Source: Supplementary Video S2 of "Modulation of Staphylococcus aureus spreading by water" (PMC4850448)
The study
S. aureus has no flagellum, yet its colonies can expand quickly over soft medium. The authors grow strain HG001 and mutant derivatives on tryptic soy medium set with agarose, and use microscopy, tilted plates and reporter strains to ask how the colony spreads.

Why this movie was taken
It is one of three recordings of HG001 colonies at different ages (20 min, 2.5 h and 4 h after inoculation); this one is the 2.5 h recording. HG001 is the strain used as wild type here. Two microlitres of bacteria were put on a 25-ml plate with 0.4% agarose; the general culture temperature was 37 °C. The colony is viewed by phase contrast at 400x and recorded with a consumer camera. There is one panel, a round field of view with dark surroundings. There is no fluorescent marker or stain; grey levels are phase contrast only. No clock or scale bar is visible in the two frames supplied, and the frame interval and the movie's real duration are not stated.

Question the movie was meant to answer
At this colony age, how are the bacteria arranged, do they change position, and if so, in what manner?

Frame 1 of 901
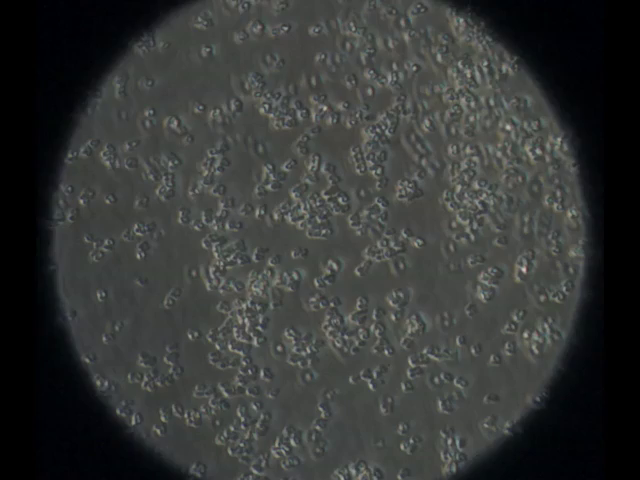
Staphylococcus aureus cells are growing here as a sparse young colony on a wet, soft agarose surface. Each is a non-flagellated coccus about 1 µm across. In this species, successive divisions switch planes and daughters often stay attached, giving pairs, tetrads and irregular clumps. Without a propeller, a cell should move only if something moves it: neighbours pushing as they grow, Brownian jostling, or flow in the surface liquid. Other work shows that S. aureus secretes phenol-soluble modulins, agr-controlled surfactant peptides that lower surface tension and help colonies spread [PMC5501909]; whether they matter at 2.5 h cannot be judged here. The movie asks whether cells at this age stay put or travel, and whether they do so singly or in groups.

At this moment the population is patchy: single cocci and pairs lie among clumps of a few to dozens of cells, with open medium between them, so the cells have not formed a confluent layer and crowding cannot be pushing most of them. Many clumps are sharp, while many cells on one side of the field look blurred and stretched along a roughly shared direction. They probably lie at another depth, out of focus, though smearing by movement could look similar; one frame cannot establish movement.

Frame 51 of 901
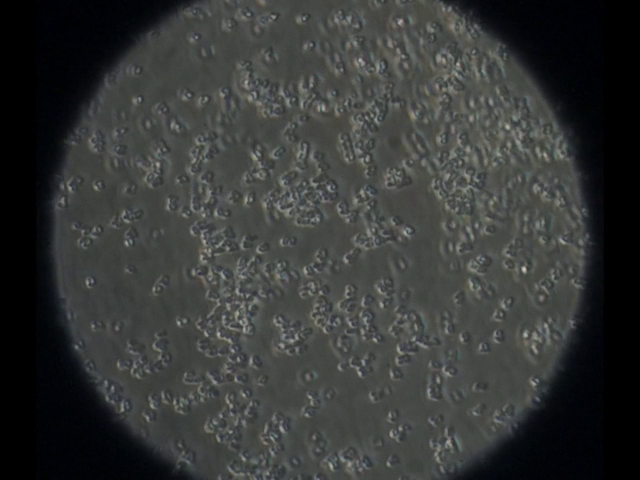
The colony contains two populations, and the sharp one is travelling past the other. The large central clump, the small clumps beside it and scattered pairs toward the sparse side all advance gradually in one direction, by nearly three cell widths, and keep their internal arrangement. The stretched, blurred cells on the crowded side and scattered blurred rings hold their places meanwhile. The sharp cells are therefore probably afloat in surface liquid and carried by it, while the blurred ones probably stick to the agarose just out of focus.

Plate drift would move every cell on the agarose alike, but here one population moves and the other does not. The moving cells also go slightly farther on the sparse side than on the crowded side, as flowing liquid allows and a rigid plate does not. Some clumps seem to loosen or change outline as sharp cells come off blurred ones lying in the same line of sight. Singles and clumps far apart would not swim identically, and no clump clearly enlarges, so independent motility and growth pushing are unlikely.

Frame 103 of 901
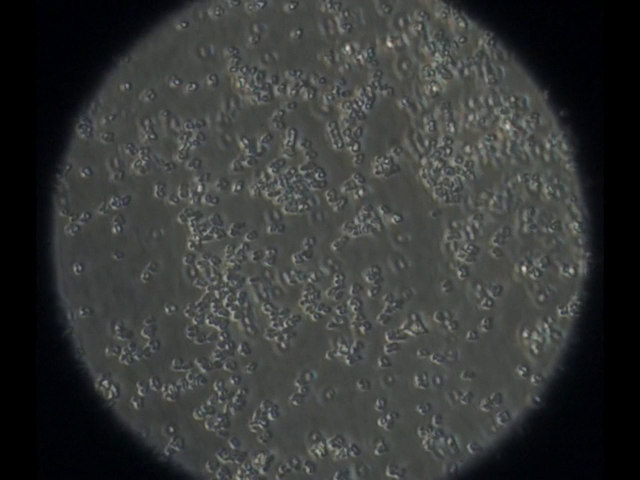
The sharp cells keep drifting as a group over bacteria that stay behind. The central clump, its neighbouring small clumps and the pairs on the sparse side hold their arrangement while moving nearly three cell widths along the same heading, at the same pace as before. Clumps and isolated pairs travel equally fast, as expected if the liquid sets the speed rather than the cells.

Below the central clump, sharp cells move off a blurred, bright patch, and streak-shaped bodies are left along the clump's edge. These streaks and those on the crowded side do not advance with the flow. Their shared oblique axis therefore does not mark the flow direction and probably comes from defocus. They look like cocci stuck to the agarose, singly and in pairs.

What drives the flow, whether surfactant, evaporation or plate tilt, cannot be told here. No expansion of the clumps is evident.

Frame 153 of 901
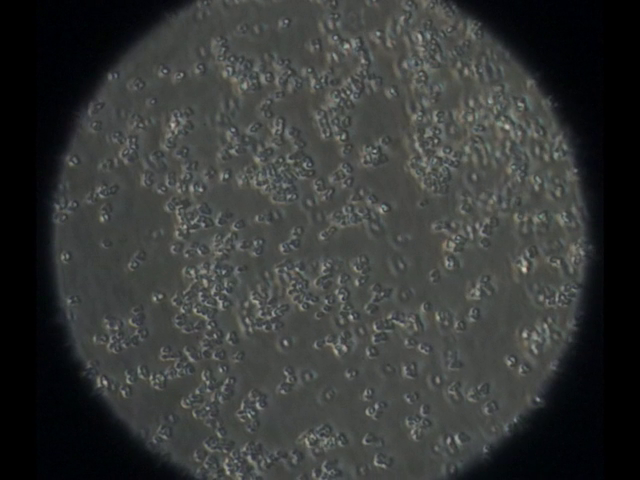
Floating bacteria continue to pass over a stationary population. The central clump, the ladder-like row of cocci beside it and the sparse-side pairs keep their arrangement through another shared advance of nearly three cell widths, so they are carried together rather than moving one by one.

The streaked cells do not cross the gaps; the sharp clumps cross them. As a clump below the centre advances, streaks along its edge come clear and remain where they were. The bright cluster near the crowded edge likewise holds its place while sharp cells pass it, so it is probably a group stuck to the agarose. Blurred brightness over a small sparse-side group appears as that group moves over stationary shapes, so it most simply marks overlap rather than cells gathering. No cell is seen to settle, and growth is not evident.

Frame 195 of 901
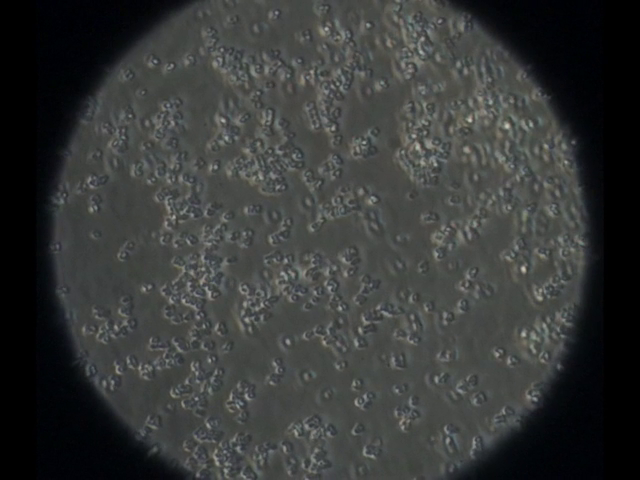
The floating sheet moves on over fixed cells, and bright spots come and go with the overlap. Above the small sparse-side group the blurred brightness has gone and its sharp cocci are clear again, so nothing had settled there. Brightness now lies on other sharp groups that have reached stationary shapes, including the clump below the central one and the tip of the large crowded-side clump. Light passing through two bodies in line is probably what brightens them.

The sharp framework, including the central clump and the ladder-like row, keeps its pattern through another shared advance of two to three cell widths. The bright cluster near the crowded edge again does not follow, which strengthens the case that it is stuck to the agarose. The streaked cells also hold their places. No growth of the clumps is evident.

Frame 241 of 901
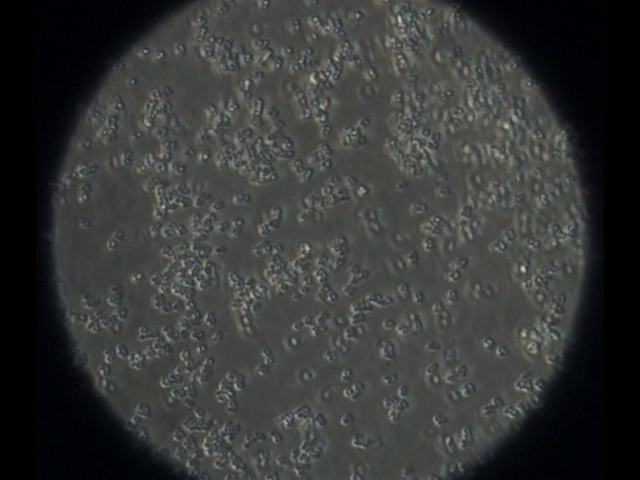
The cells that are in focus behave as one coherent floating layer: the central clump, the ladder-like row and the sparse-side pairs advance together by another two to three cell widths, gradually, with little rearrangement within clumps. No enlargement of clumps is evident, so growth is unlikely to be displacing them.

The bright cluster near the crowded edge and many blurred rings and streaks stay where they are while the sharp cells pass them. They have the size and pairing of cocci, so they are probably bacteria adhering to the agarose while the rest drift above. They form a smaller population than the sharp cells over most of the field, but are dense on the crowded side.

Brightness has faded from the large crowded-side clump's tip and appeared on other groups, which fits changing overlap between the two layers. No single cell or cluster is seen to leave either population.

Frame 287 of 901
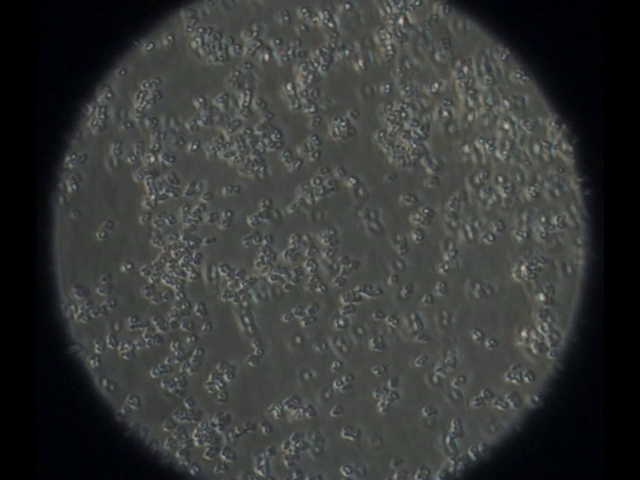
The colony's sharp cells again move as one coherent sheet. The central clump, the sparse-side pairs and small groups far apart on the crowded side all advance steadily by two to three cell widths in nearly the same direction, and most keep their spacing. Independently moving cocci would not keep such a pattern, and strong Brownian jostling would scramble it. No clump enlarges enough to suggest pushing by growth.

The blurred doublet near the centre and several pale rings stay almost fixed, and a slender streak is left in open medium as the clump that overlay it moves off. These coccus-like shapes are probably bacteria adhering to the agarose below, so the two layers really slide past each other, with liquid between. Bright spots fading and reappearing over clumps fit changing overlap; no cell is seen to switch layers.

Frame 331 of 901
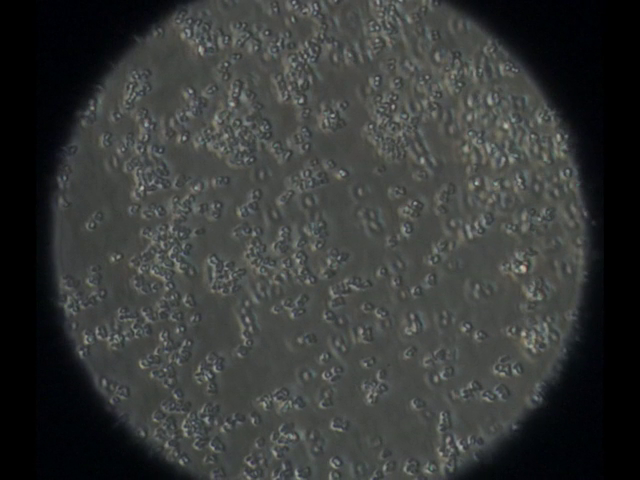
The sharp cells still travel as one sheet over a blurred layer that looks like other bacteria. Sparse-side pairs, the central clump and groups near the crowded edge keep their spacing as they move two to three cell widths the same way, at a steady pace. As clumps move off, blurred rings and doublets of roughly coccus size emerge along their trailing edges, notably behind the large sparse-side clump and the crowded-side one, and then hold their places.

So many cocci-like shapes in pairs favour a second layer of bacteria at another depth. The stationary layer is probably the one adhering to the agarose, and the sharp layer the one carried in the liquid above it. Loosened clump outlines largely fit this changing overlap; no growth or clump break-up is evident.

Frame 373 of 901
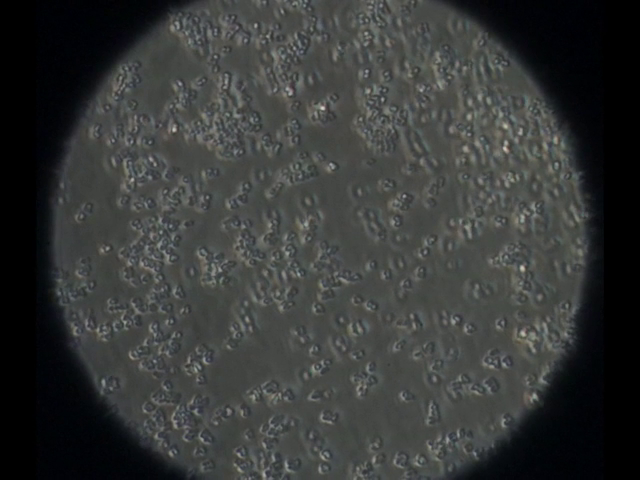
The sharp bacteria are still being carried as one sheet, sliding past a blurred population that stays almost fixed. Sparse-side pairs, the central clump and groups near the crowded edge all advance about two cell widths in nearly the same direction, at a steady pace with no pause or burst. They mostly keep their spacing, so nothing points to cells travelling on their own.

The blurred doublet and rings near the centre hold their places. A short chain beside the central clump separates as its sharp cells move on and leave elongated, blurred shapes behind, so it was partly an overlap of two layers rather than a linked row. A sparse-side pair and a small clump brighten as they advance, probably because light is refracted through overlapping cells.

Simple stage drift cannot explain one layer of bacteria sliding past another on the same plate. Surface liquid carrying the sharp layer, with the blurred cells stuck beneath it, is the better explanation. No growth is evident.

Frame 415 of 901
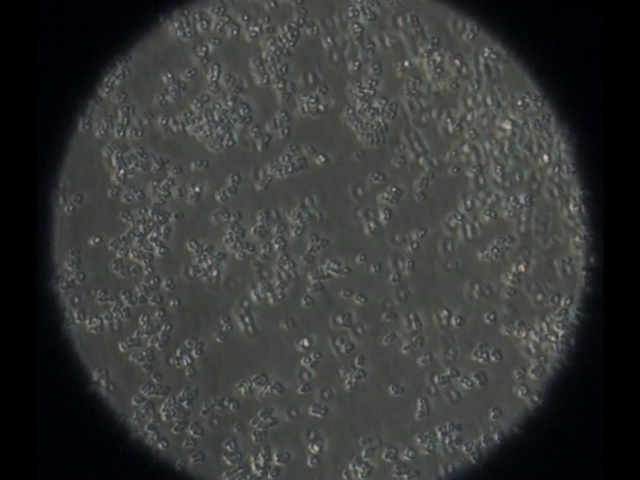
The sharp bacteria keep travelling as one sheet. Pairs at the sparse edge, the central clump and groups near the crowded edge all move about two cell widths nearly the same way at an even pace, and nearly all keep their spacing. Displacement this coherent across the whole field needs one shared cause, most simply liquid flow, rather than motility of individual cocci. It is not quite rigid: the direction on the sparse side differs by a few degrees from that on the crowded side, as in a gently sheared flow.

The blurred rings and streaks again hold still, and this interval clarifies the bright cells. Two small groups, one below the field centre and one farther down, brighten as they slide onto stationary blurred rings, while a bright sparse-side pair dims as it moves on. Brightness therefore seems to mark overlap, probably because one body refracts light into the other. No clump visibly grows or breaks up.

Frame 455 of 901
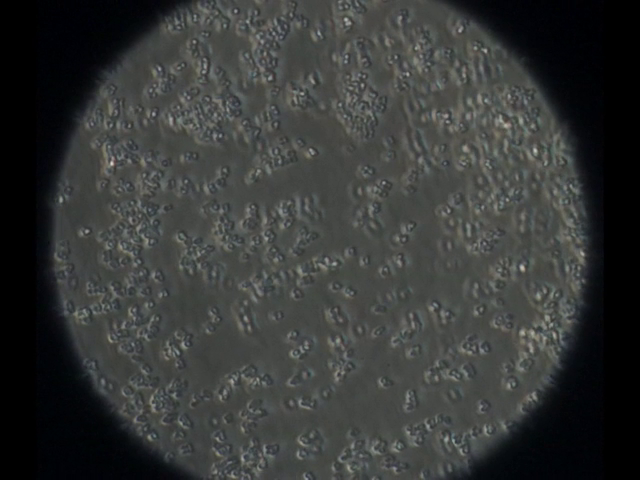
The sharp bacteria continue as one sheet, carried about two cell widths toward the sparse edge at an even pace, with clumps and pairs keeping their spacing. One bright group below the field centre dims and opens into separate sharp cells as it leaves a blurred partner, again an overlap ending rather than a clump breaking up.

Blurred, coccus-sized shapes emerge behind several clumps, notably the compact one on the sparse side, and then hold still, as does the isolated doublet nearby. Since they stay put, defocus rather than motion probably stretches them along their shared axis. By now the whole blurred layer has crept together by about half a cell width since the movie began, while the edge of the field and dust specks in the optics have not moved. The shapes therefore belong to the specimen, probably bacteria on the agarose, with the floating layer sliding over them through surface liquid. No growth or independent cell movement is evident.

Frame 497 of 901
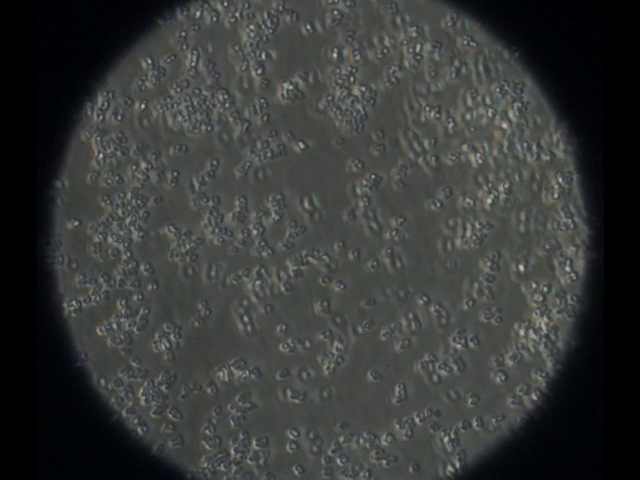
The sharp bacteria are still carried as one sheet, about two cell widths toward the sparse side at an even pace, and the lack of jostling is informative. Once the shared flow is allowed for, a typical sharp cell strays by less than a tenth of its width over an interval like this. Free cocci about 1 µm across in liquid should jiggle and drift apart, yet isolated pairs separated by open medium keep their spacing. They are therefore perhaps held at the air-liquid interface or in a viscous film and carried with it; attachment to the agarose is unlikely, since they slide past the stationary cells.

The blurred shapes are equally orderly. The doublets below the field centre hold still, another becomes clearer at the centre as the sharp group over it moves off, and one appears behind a pair on the crowded side. They probably adhere to the agarose.

A sparse-side clump dims while the small group beside the large crowded-side clump brightens, again fitting changing overlap. No growth or independent movement is evident.

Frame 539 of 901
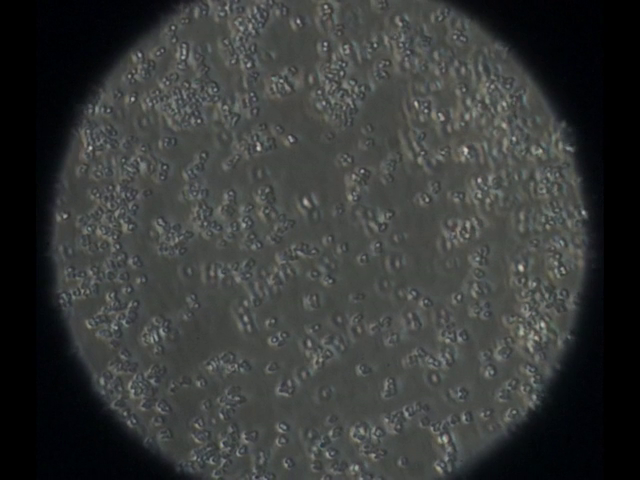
The sharp bacteria are still carried as one sheet, and passing over the blurred layer disturbs neither population, so the two layers probably do not stick or rub against each other. Sharp pairs, small groups and the large clumps all move about two cell widths toward the sparse side, evenly and without a burst. Meanwhile, the blurred group beside the field centre holds its form and place as sharp cells leave its edge, and a faint ring emerges behind a small clump above it and also stays put. Contact between cells should drag or break up some of these shapes; none visibly moves with the sheet.

A compact sparse-side clump becomes striped and bright and a crowded-side one brightens as each slides over stationary shapes, with no regrouping of their cells. This fits two bacterial layers separated by liquid, the lower one adhering to the agarose. No growth or independent movement is evident.

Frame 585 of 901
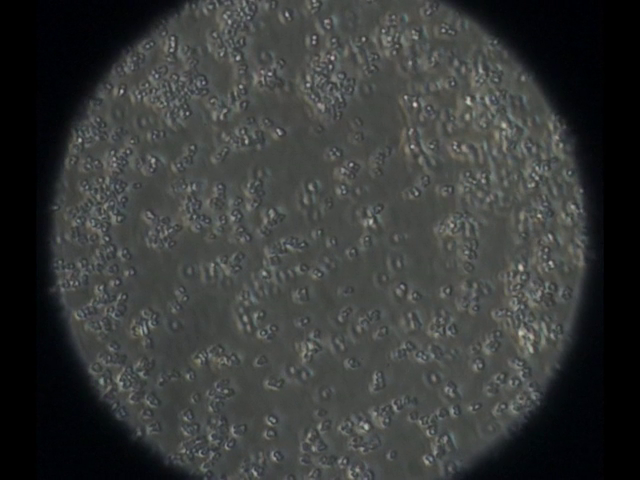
The sharp bacteria are still carried as one sheet, and their apparent meetings with other cells are crossings rather than aggregation. Pairs, small groups and the large clumps all advance about two cell widths toward the sparse side, at an even pace and with their spacing kept. On the crowded side, a short sharp chain comes alongside a compact group and the two look joined into an arc, while a blurred group is left behind where sharp cells had overlain it. A sparse-side clump likewise uncovers a coccus-sized ring, which holds still.

Near the centre, a bright doublet dims while a neighbouring group brightens as it moves over blurred shapes, again fitting changing overlap rather than attachment or release. The stationary shapes form pairs and clusters much like the sharp cells, as bacteria of the same colony left adhering to the agarose would. No growth or independent movement is evident.

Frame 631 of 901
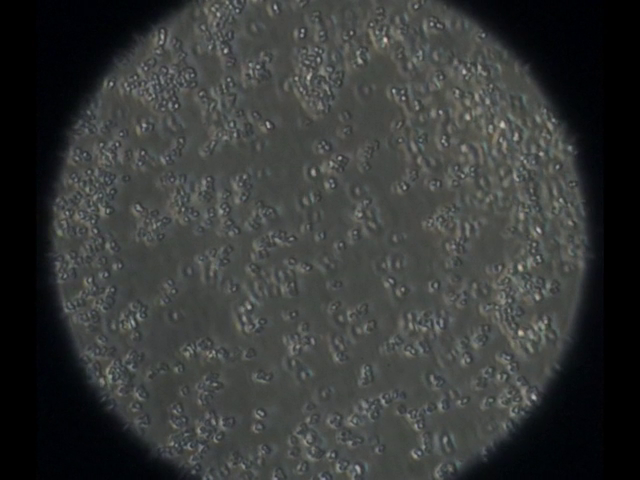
The sharp bacteria continue to move as one sheet, about two cell widths along the same heading and with no burst, and the arc seen last time on the crowded side now comes apart. Its sharp cells move on together while a row of blurred, stretched shapes stays behind, so the arc was two overlapping populations, not an attached chain. The bright group near the centre likewise dims as it uncovers blurred shapes. Below the arc, a compact clump slides onto stationary shapes and becomes a striped band, without its cells visibly regrouping.

The blurred population is dense on the crowded side and patchy elsewhere, and that pattern stays put. Adhesion to the agarose has therefore probably been uneven across the colony, with the moving sheet carried over it by liquid. No growth or independent movement is evident.

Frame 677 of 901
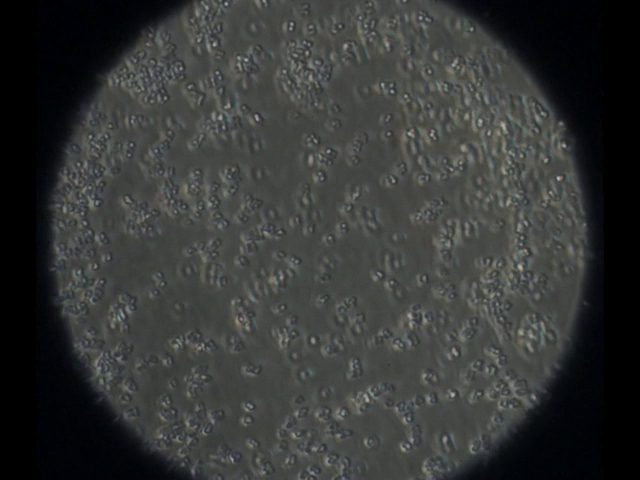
The sharp bacteria are still carried as one sheet, at an even pace and about two cell widths toward the sparse side, and they uncover a stationary cluster built much like their own clumps. Near the crowded edge, sharp cells draw away from a rounded, blurred group of coccus-sized bodies, which stays behind across an opening gap. *S. aureus* daughters tend to stay attached after division, so this shared clump architecture fits a clump of bacteria stuck to the agarose.

The striped band reported last time loses its stripes and brightens at one end as its sharp cells move on, so the stripes were overlap rather than cells lining up. A short row of blurred shapes beside a neighbouring crowded-side clump likewise holds still as that clump leaves it.

Bodily transport in the liquid film remains the best explanation. No growth, clump break-up or independent movement is evident.

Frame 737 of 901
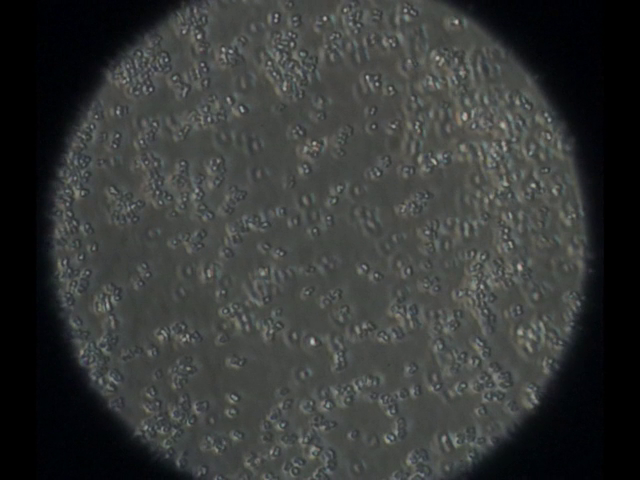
The sharp bacteria are still carried as one sheet, which is translated and slightly sheared rather than stretched. Sparse-side pairs, the elongated clump on the crowded side and cells near the crowded edge all advance nearly three cell widths over this longer interval, without a burst, and the heading on the sparse side differs by a few degrees from that on the crowded side. A loose arc of cells around open medium also keeps its outline. If growth or surfactant were spreading the cells apart within this field, gaps should widen; none clearly does, though local expansion too slow to see is possible. Outward spreading elsewhere could still be carrying this patch.

The gap to the rounded, blurred cluster at the crowded edge widens further while that cluster holds its place. A bright group between it and the field centre dims as its sharp cells leave blurred partners, again an overlap ending. The shear fits flowing liquid, which need not move everywhere alike, and not a rigidly drifting plate. No growth or independent movement is evident.

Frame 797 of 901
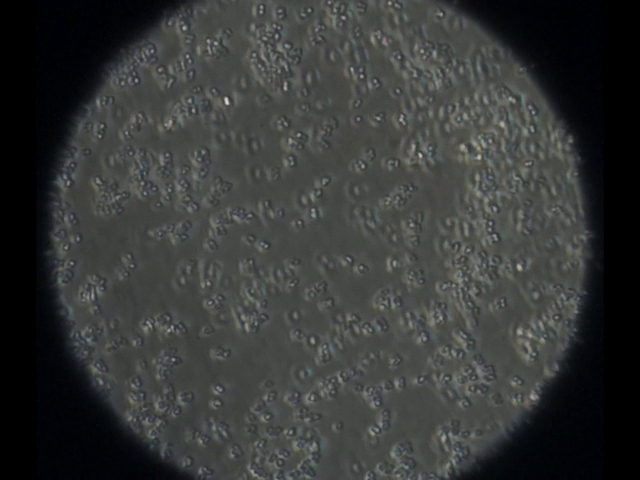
The sharp bacteria are still carried as one sheet, nearly three cell widths toward the sparse side at an even pace, and one crossing now shows the overlap effect at single-cell scale. On the crowded side of the field centre, a sharp coccus or pair meets a stationary blurred ring, flares briefly and then dims. Its neighbours keep their spacing, so nothing has stuck or been dragged. The flare is probably phase contrast from two bodies lining up in depth, not a change in the cell.

Near the crowded edge, more sharp cells arrive beside the rounded blurred cluster and now seem to join it in a band. The cluster itself holds still, so earlier separations predict another crossing rather than aggregation.

Blurred doublets near the centre also stay put. A floating layer carried by liquid over cells stuck to the agarose remains the best explanation. No growth or independent movement is evident.

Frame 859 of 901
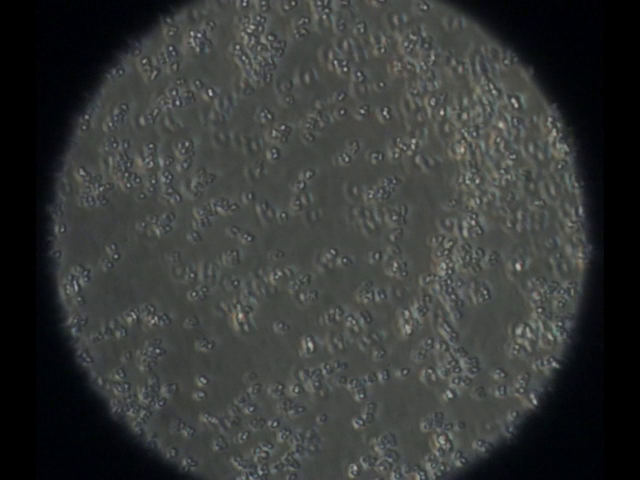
The sharp bacteria are still carried as one sheet, about three cell widths toward the sparse side at an even pace, and the crossing predicted near the crowded edge appears to be under way. The band that seemed to join sharp cells to the rounded blurred cluster opens: a sharp group moves ahead and sits beside the cluster, which stays put, so these cells had not aggregated.

Below the field centre, a sharp group brightens as it moves onto stationary blurred shapes, again fitting overlap. One bright, coccus-sized spot on the crowded side is an exception: it stays bright and in place throughout while nearby sharp cells move away. It has crept only as far as the other stationary cells have, so it is probably a cell or particle stuck to the agarose with them.

A floating layer carried over adhering cells, with liquid between, remains the best explanation. No growth or independent cell movement is evident.

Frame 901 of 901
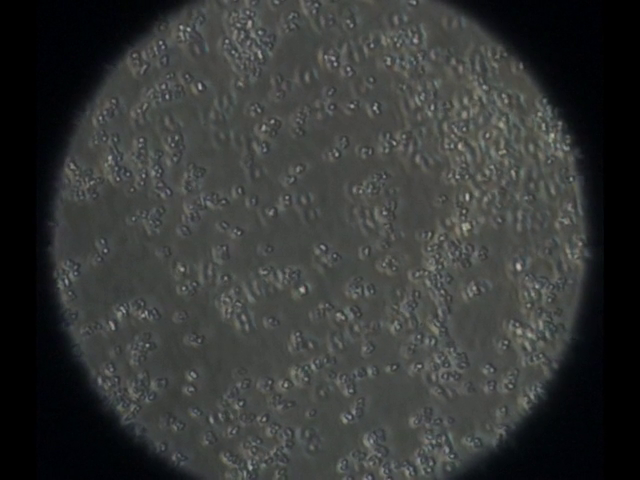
The sharp bacteria end the movie as they have travelled throughout: as one sheet, carried another two cell widths or so toward the sparse side at an even pace. Summed over the recording, they have moved some 40 cell widths, yet pairs and clumps keep their spacing. The stationary cells have crept only about one cell width in the same time. Nothing indicates active motility or growth pushing.

The bright group below the field centre dims and opens as its sharp cells leave blurred partners behind. Nearby, one coccus in a moving group flares as it meets a stationary ring, again overlap rather than attachment. The bright spot near the crowded edge still holds its place among the stationary cells.

At this age, then, the cells are arranged in scattered clumps and pairs. Most drift collectively and passively, while a smaller population stays behind, probably stuck to the agarose. The movie does not show what drives the flow, or whether secreted surfactant contributes.

